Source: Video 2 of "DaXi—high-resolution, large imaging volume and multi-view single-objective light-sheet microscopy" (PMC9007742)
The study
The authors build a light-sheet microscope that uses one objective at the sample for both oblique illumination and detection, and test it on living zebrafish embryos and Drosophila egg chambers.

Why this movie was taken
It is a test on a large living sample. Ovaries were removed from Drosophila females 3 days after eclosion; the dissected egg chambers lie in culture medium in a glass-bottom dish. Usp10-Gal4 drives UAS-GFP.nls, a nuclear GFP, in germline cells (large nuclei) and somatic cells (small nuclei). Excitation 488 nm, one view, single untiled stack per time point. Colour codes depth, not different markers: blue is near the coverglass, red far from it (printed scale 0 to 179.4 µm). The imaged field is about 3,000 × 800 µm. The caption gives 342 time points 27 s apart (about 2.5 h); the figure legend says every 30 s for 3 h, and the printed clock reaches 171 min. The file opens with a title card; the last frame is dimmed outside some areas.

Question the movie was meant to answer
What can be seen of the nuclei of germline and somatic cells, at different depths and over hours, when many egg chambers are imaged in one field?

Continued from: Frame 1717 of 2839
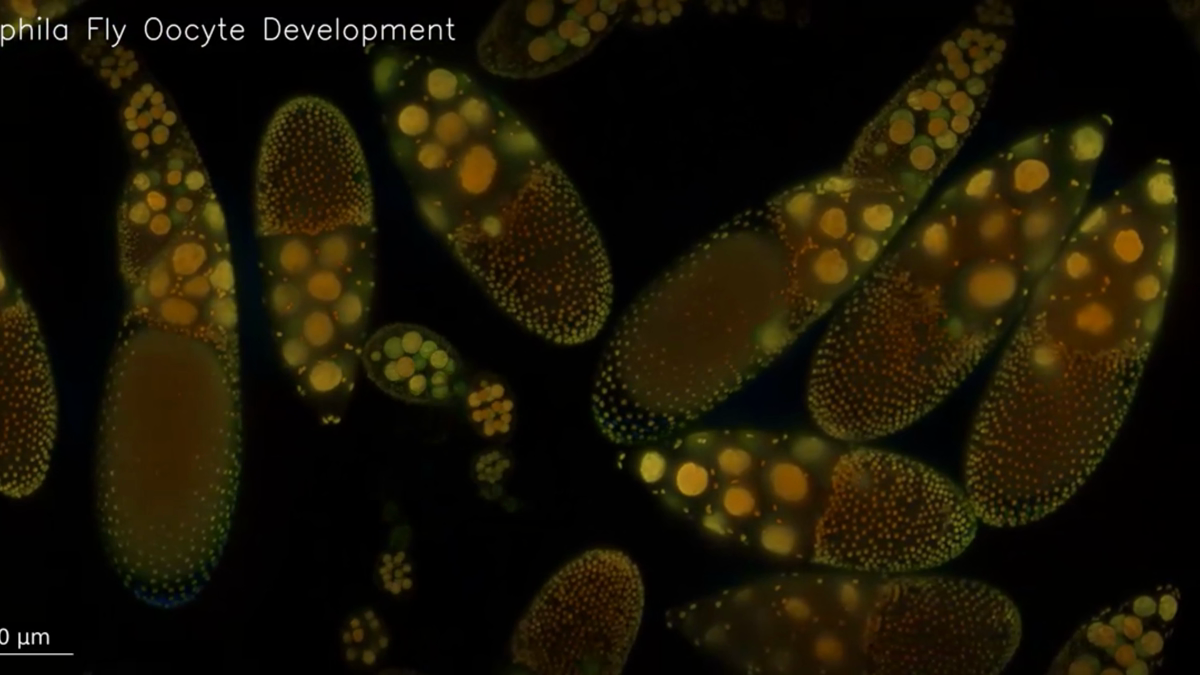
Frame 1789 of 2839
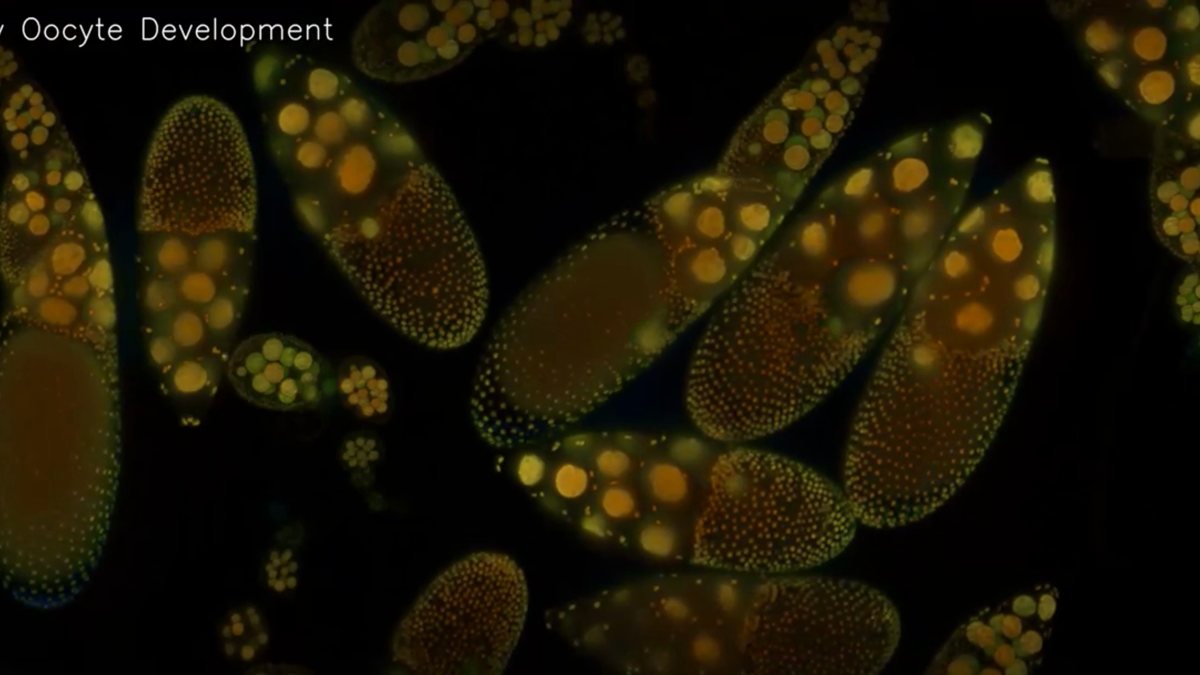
The left-hand ovariole goes on rocking, as repeated muscle-sheath contraction would make it do. Twice in roughly 6 min (extrapolated), about 3 min apart, the stage-10-like chamber tilts to some 30–35° from upright and returns. Both its ends move, so it turns about its middle, while its centre shifts some 20–30 µm toward the posterior end, bringing the oocyte end close to the neighbouring presumed post-stage-10 chamber. Each time, the small chamber swings from nearly horizontal to steep, shifts toward the coverglass and recovers, strengthening the case for one connected ovariole.

Each outward tilt builds up over a minute or so, through intermediate angles, whereas the return is complete within one volume. That asymmetry could reflect slow pulling and faster recoil, but volumes half a minute apart could hide quicker beats. In other work, isolated ovarioles contract about three times a minute, in bursts (PMC1526757), so each slow tilt may sum several contractions.

The nurse-cell and follicle nuclei turn as a fixed pattern. Neighbouring large chambers barely move, so the rocking is local, and neither dumping nor oocyte-boundary advance is visible.

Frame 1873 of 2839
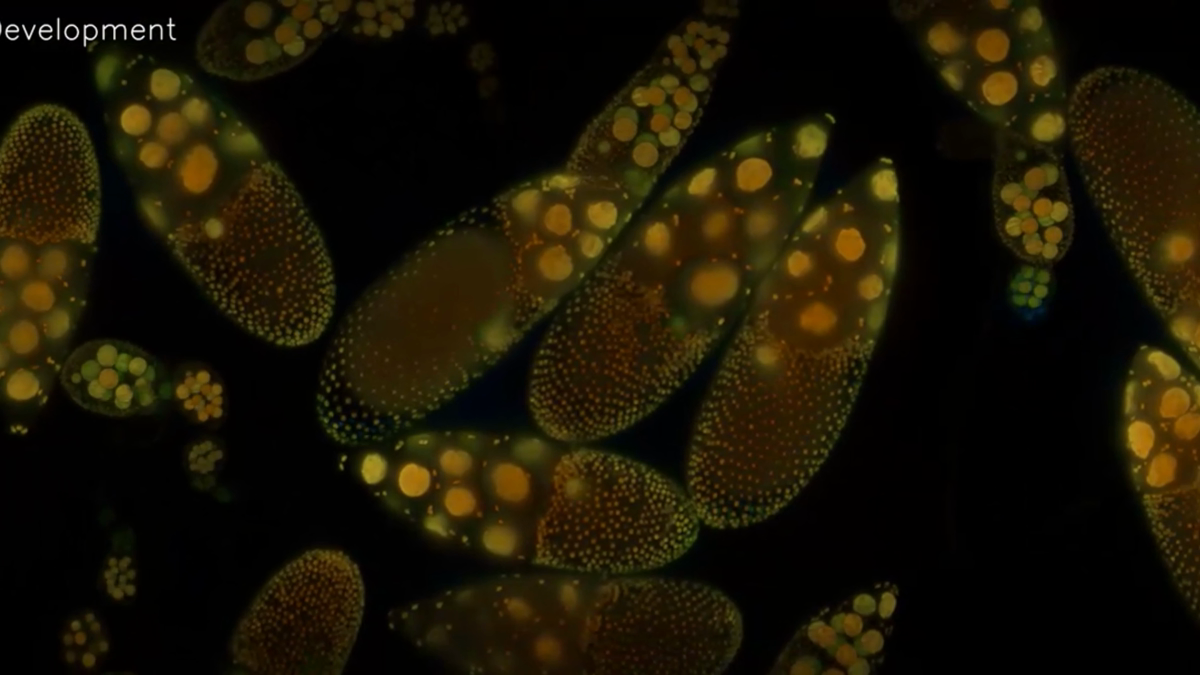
The rocking of the left-hand ovariole subsides, while the right-hand chain keeps cycling, as separately contracting muscle sheaths would allow. Over roughly 7 min (extrapolated) the right-hand chain draws in about four times and trails out again between, with draws about 1.5–3 min apart. Whenever it looks short, its two youngest chambers lie nearer the coverglass; when it extends, they lie farther away and separate from each other. Part of the apparent shortening is therefore the chain's young end tipping toward the glass, which refines my earlier account of simple lengthening and shortening. The larger chamber next to them keeps its shape and nuclear arrangement, so this pull is probably taken up in the young chambers and stalks. Volumes half a minute apart may still hide faster beats.

The left-hand stage-10-like chamber tilts only about 5°, its anterior tip and the small chamber shifting together. Neighbouring large chambers hold their positions, nurse-cell nuclei stay sharp, and no oocyte boundary visibly advances.

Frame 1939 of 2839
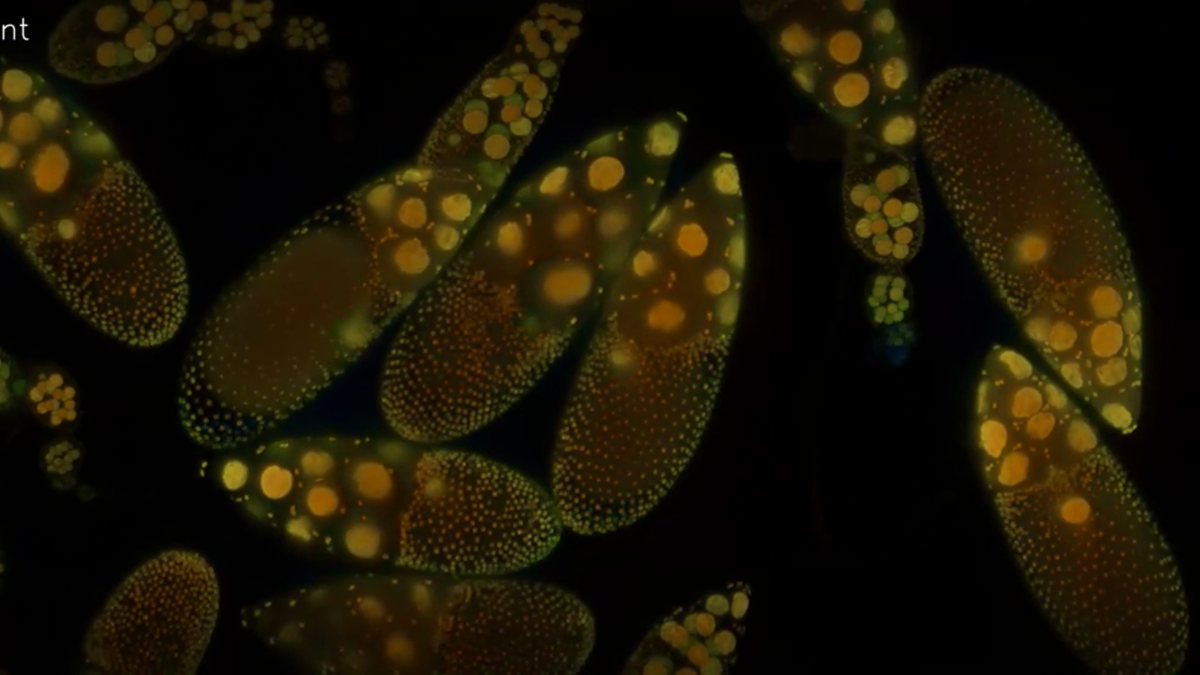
The right-hand ovariole completes another pull and release, so its muscle sheath is probably still contracting. Over roughly 5 min (extrapolated), its youngest chambers first extend away from the larger one. They separate fully and lie farther from the coverglass after about 2–3 min, then draw back against it within a minute, closer to the glass again. They re-extend only part-way and then hold, so successive excursions differ in size. At full extension, the larger chamber's younger-facing end tapers slightly and then rounds up, suggesting that the stalk passes some tension into it.

The nearby pair of large chambers, back in view through panning, keeps its side-by-side contact without moving with the chain, but it has developed. Since the first minutes its nurse-cell compartments have shortened by over a quarter, crowding nurse nuclei into the anterior tips. The oocytes have lengthened to outsize them, and follicle nuclei over the oocytes have spread from about 12–13 to 15–16 µm apart. The round nucleus just inside each oocyte's anterior border, probably the oocyte's own, has moved forward with it. This fits slow nurse-to-oocyte transfer, with the epithelium stretching over a growing oocyte, so these chambers are probably late stage 10 or slightly older. Nurse nuclei remain distinct, and nothing moves fast enough to look like rapid dumping.

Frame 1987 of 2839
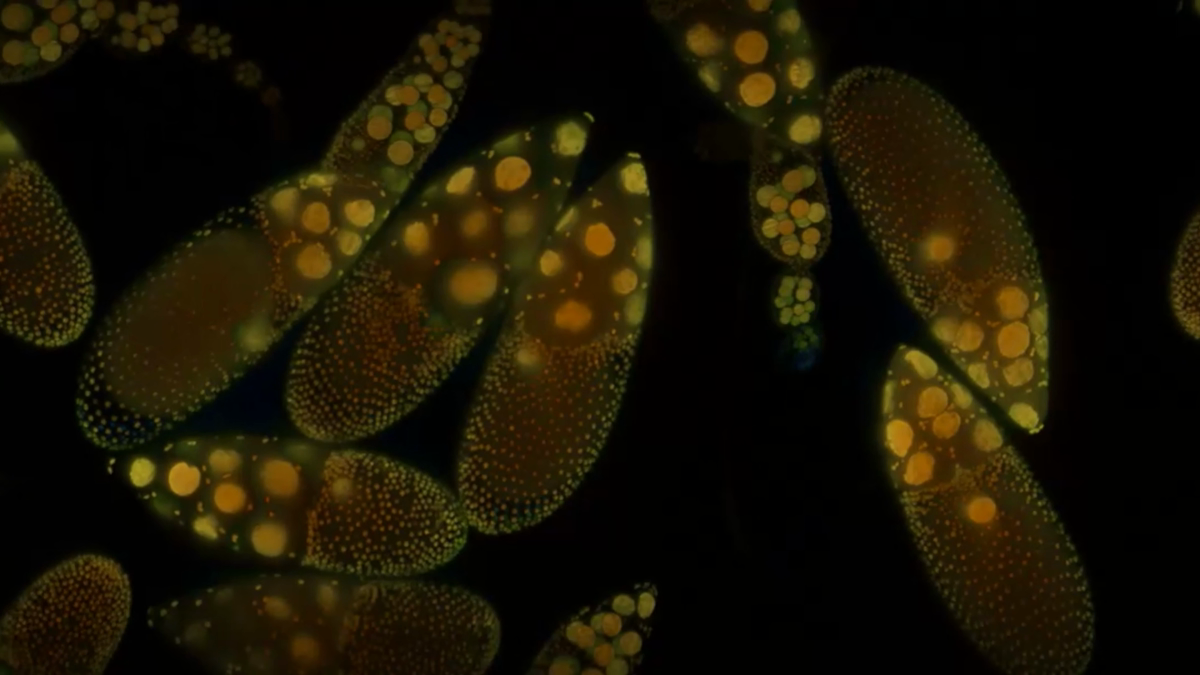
The right-hand ovariole runs through another full pull and release, so the hold I described at the end of the last interval was only a pause. Over roughly 4 min (extrapolated), its youngest chambers first draw in and tip closer to the coverglass. They then swing out away from the glass within about half a minute, separating into a trailing chain, stay extended for nearly two minutes and tip back. Each switch occupies about one volume, so its true speed is hidden. Rhythmic muscle-sheath contraction still fits best.

While the chain is extended, the larger chamber's younger-facing end briefly lengthens and a few nurse-cell nuclei shift into it. The end then rounds up again while the younger chambers are still out. This strengthens the idea that tension passes through the stalk and deforms the follicle elastically.

The adjoining pair of large chambers keeps its contact, nurse-cell pattern and oocyte-nucleus positions. Dumping is still not visible, and this pulling evidently does not trigger it.

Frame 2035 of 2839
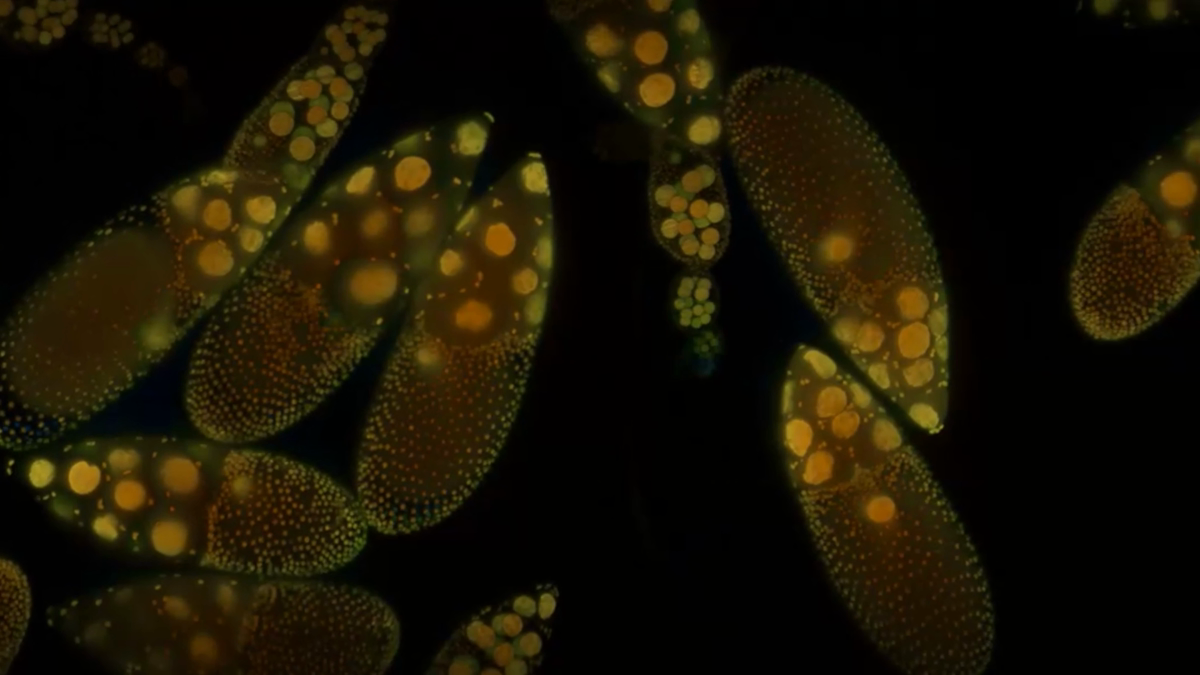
The right-hand ovariole repeats its previous cycle with nearly the same sequence, as expected if its muscle sheath is beating semi-rhythmically. Over roughly 4 min (extrapolated), its two youngest chambers first tip nearer the coverglass. They swing away and trail out separately for nearly two minutes, then within about half a minute draw in tightly against the larger chamber, close to the glass, before partly re-extending. That is one large excursion about every two to two and a half minutes. Isolated ovarioles contract about three times a minute in other work (PMC1526757), so volumes half a minute apart could alias a faster beat. The larger chamber deforms little this time, so the stalk and young chambers probably absorb most of the pull.

The adjoining large pair keeps its contact and its oocyte-nucleus positions. In both, small follicle nuclei crowd at the nurse cell–oocyte border, probably centripetal cells, which in other work cover the oocyte's anterior face in stage 10B. This supports late stage 10, but the cells do not visibly advance here, and the nurse-cell nuclei stay distinct, without visible dumping.

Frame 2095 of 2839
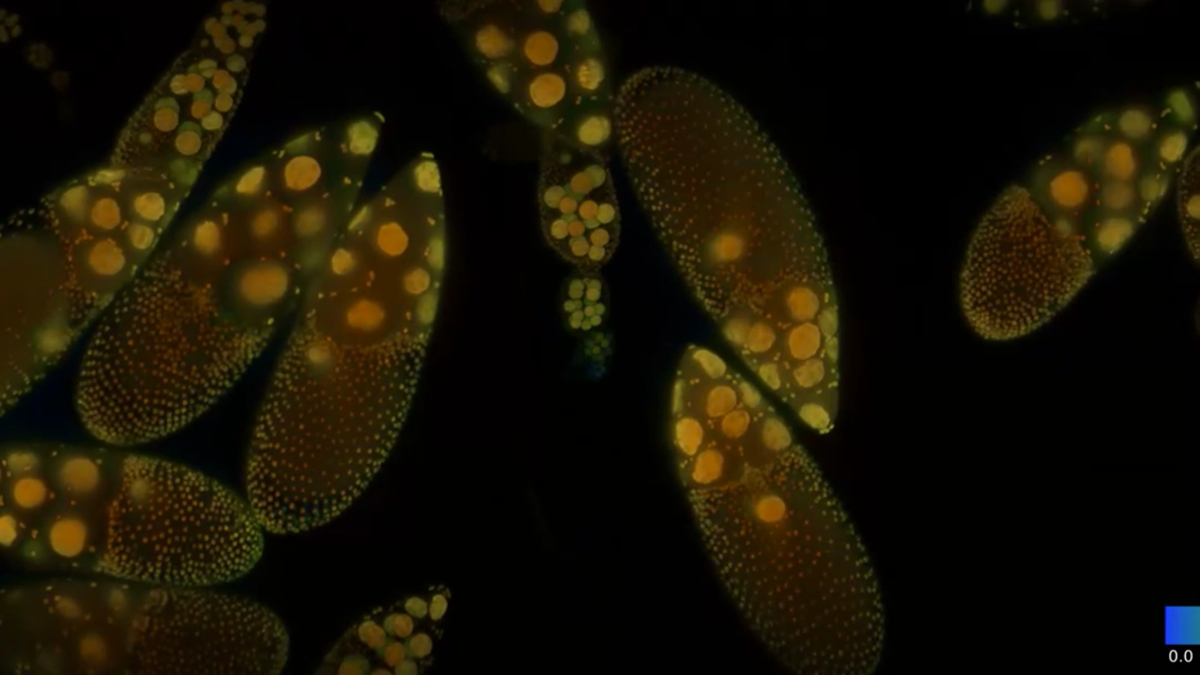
The right-hand ovariole draws in about three times, some 1–3 min apart, in this roughly 5 min interval (extrapolated), so its muscle sheath is probably still contracting semi-rhythmically. Its young end first draws in against the larger chamber and tips toward the coverglass. It then swings away and trails out in two steps until an additional faint cluster of nuclei appears, perhaps the germarium or the youngest cyst. It snaps back in under a minute, partly re-extends, draws in briefly once more and is part-way out again by the end. Fast retraction with slower extension fits active shortening followed by passive recovery, though one volume every half minute leaves the true speeds open.

The second chamber's nurse-cell nuclei look compact, then open into a ring at full extension, then compact again, so the cyst is probably being seen from a new angle rather than rearranging.

The large chambers, including one re-entering through panning, keep sharp nurse-cell nuclei and fixed oocyte boundaries over these minutes, so dumping is still not visible.

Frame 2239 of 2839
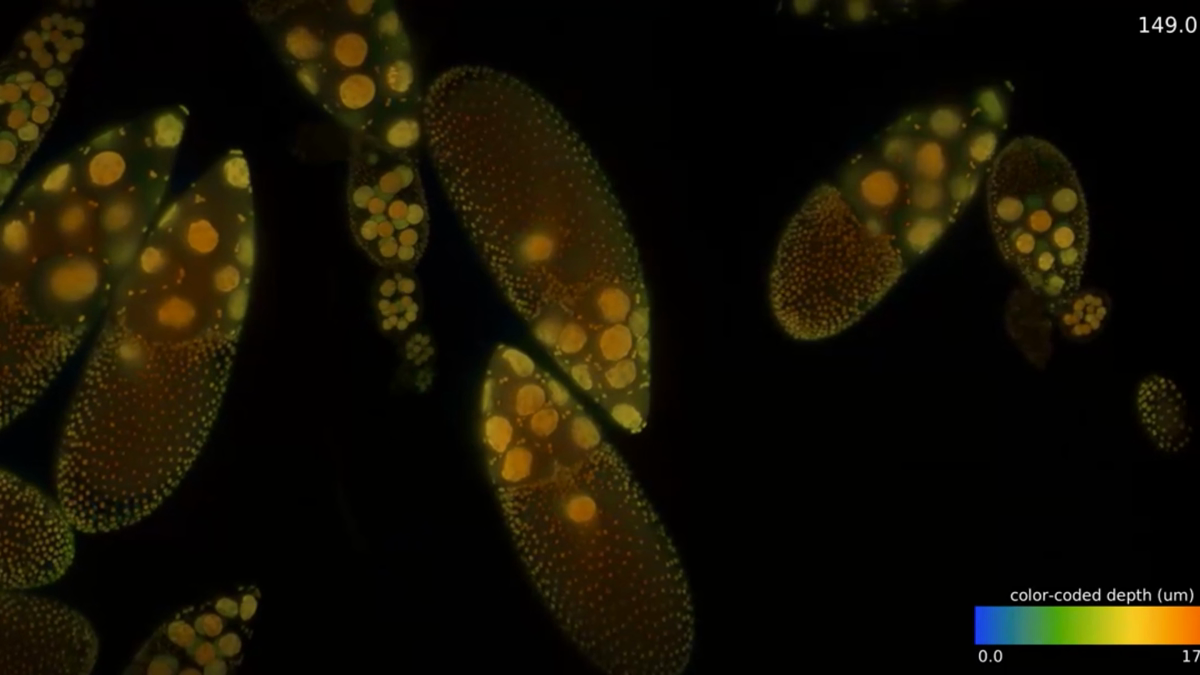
The right-hand ovariole is still being drawn in and released as the printed clock reaches 149 min, so its muscle sheath probably keeps contracting late in culture. Over roughly 12 min (extrapolated) its young end draws in about six times. Each time the youngest cyst drops toward the coverglass or from view and the next chamber moves closer to the glass, usually for only a volume or two, and both then trail out again, farther from it. The draws are some 1–2.5 min apart, though shorter beats could be missed; the rhythm neither quickens nor slows clearly.

Panning brings in a separate group that keeps its arrangement. Its largest chamber has follicle nuclei packed densely over an oocyte filling nearly half the follicle, probably early stage 10. In the large neighbouring pair, follicle nuclei lie sparser over bigger oocytes, about 15–16 µm apart, as expected if growth spreads a non-dividing epithelium.

In that pair, nurse-cell nuclei stay sharp and, like the oocyte nuclei, hold their places within a few micrometres, so the slow transfer that enlarged these oocytes has paused or stopped and dumping is still not visible.

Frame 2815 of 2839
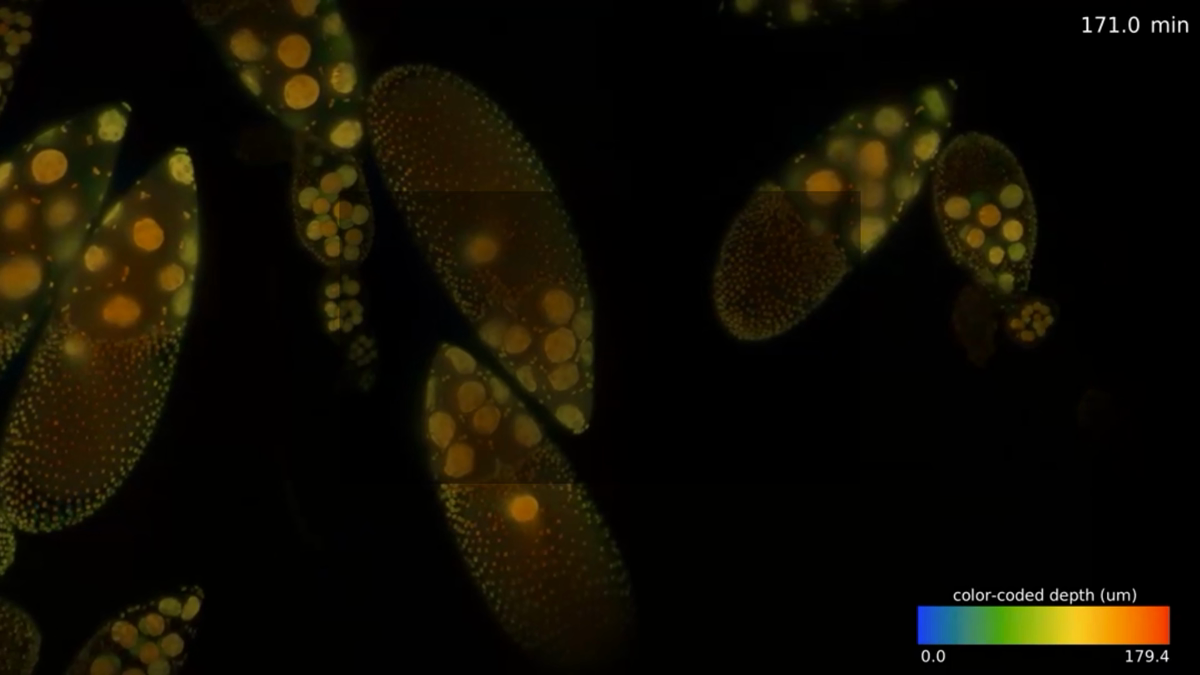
The right-hand ovariole keeps cycling almost to the end of culture, so its muscle sheath is probably still contracting. From 149 to 169 min its two youngest chambers draw in much nearer the coverglass about eleven times, typically 2–2.5 min apart, and trail out again farther from the glass in between. They are extended when the clock stops at 171 min. In other work isolated ovarioles contract about three times a minute, in bursts (PMC1526757), so half-minute volumes may be showing bursts or an aliased beat rather than single contractions.

The adjoining large pair keeps its nurse-cell nuclei, oocyte nuclei and crowded follicle nuclei at the nurse cell–oocyte border in place, within a few micrometres, for these 22 min. Centripetal closure and dumping therefore remain unseen, and oocyte growth has halted or become very slow. These follicles may simply be waiting, though arrest in culture is possible.

A small follicle and one oocyte end near the field's edge dim from about 167 min, before the clock stops. This is more likely an edge-of-field effect than GFP leakage or death, since neighbouring nuclei keep their brightness. The dimmer nuclei inside straight-edged areas reflect the closing display. Overall, muscle-driven movement far outpaced developmental progress here.

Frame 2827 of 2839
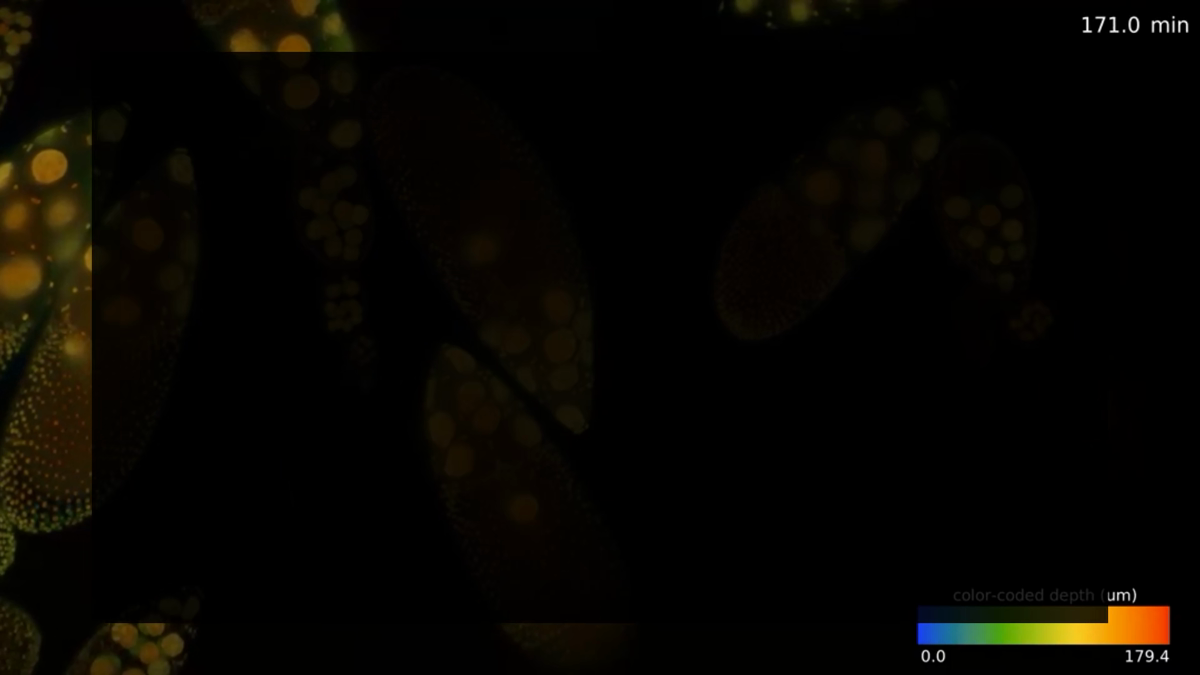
The egg chambers do nothing new here. The clock stays at 171 min and every nurse-cell and follicle-cell nucleus keeps its place while the closing fade darkens the display. The fade also dims part of the printed scale, so this loss of signal is not GFP leakage, bleaching or cell death. It also cannot show that the muscle sheaths have stopped, because no new time point is shown.

The held final state still shows a developmental gradient. In the chain between the two large pairs, nurse-cell nuclei get steadily smaller from the big chamber to the youngest cyst, as expected if older cysts have gone through more endocycles. Nurse-cell nuclei were still sharp and rounded in the large chambers before the fade, so the nuclear envelopes there were probably intact at the end of culture. Whether these follicles would have gone on to dump or had arrested remains unresolved.

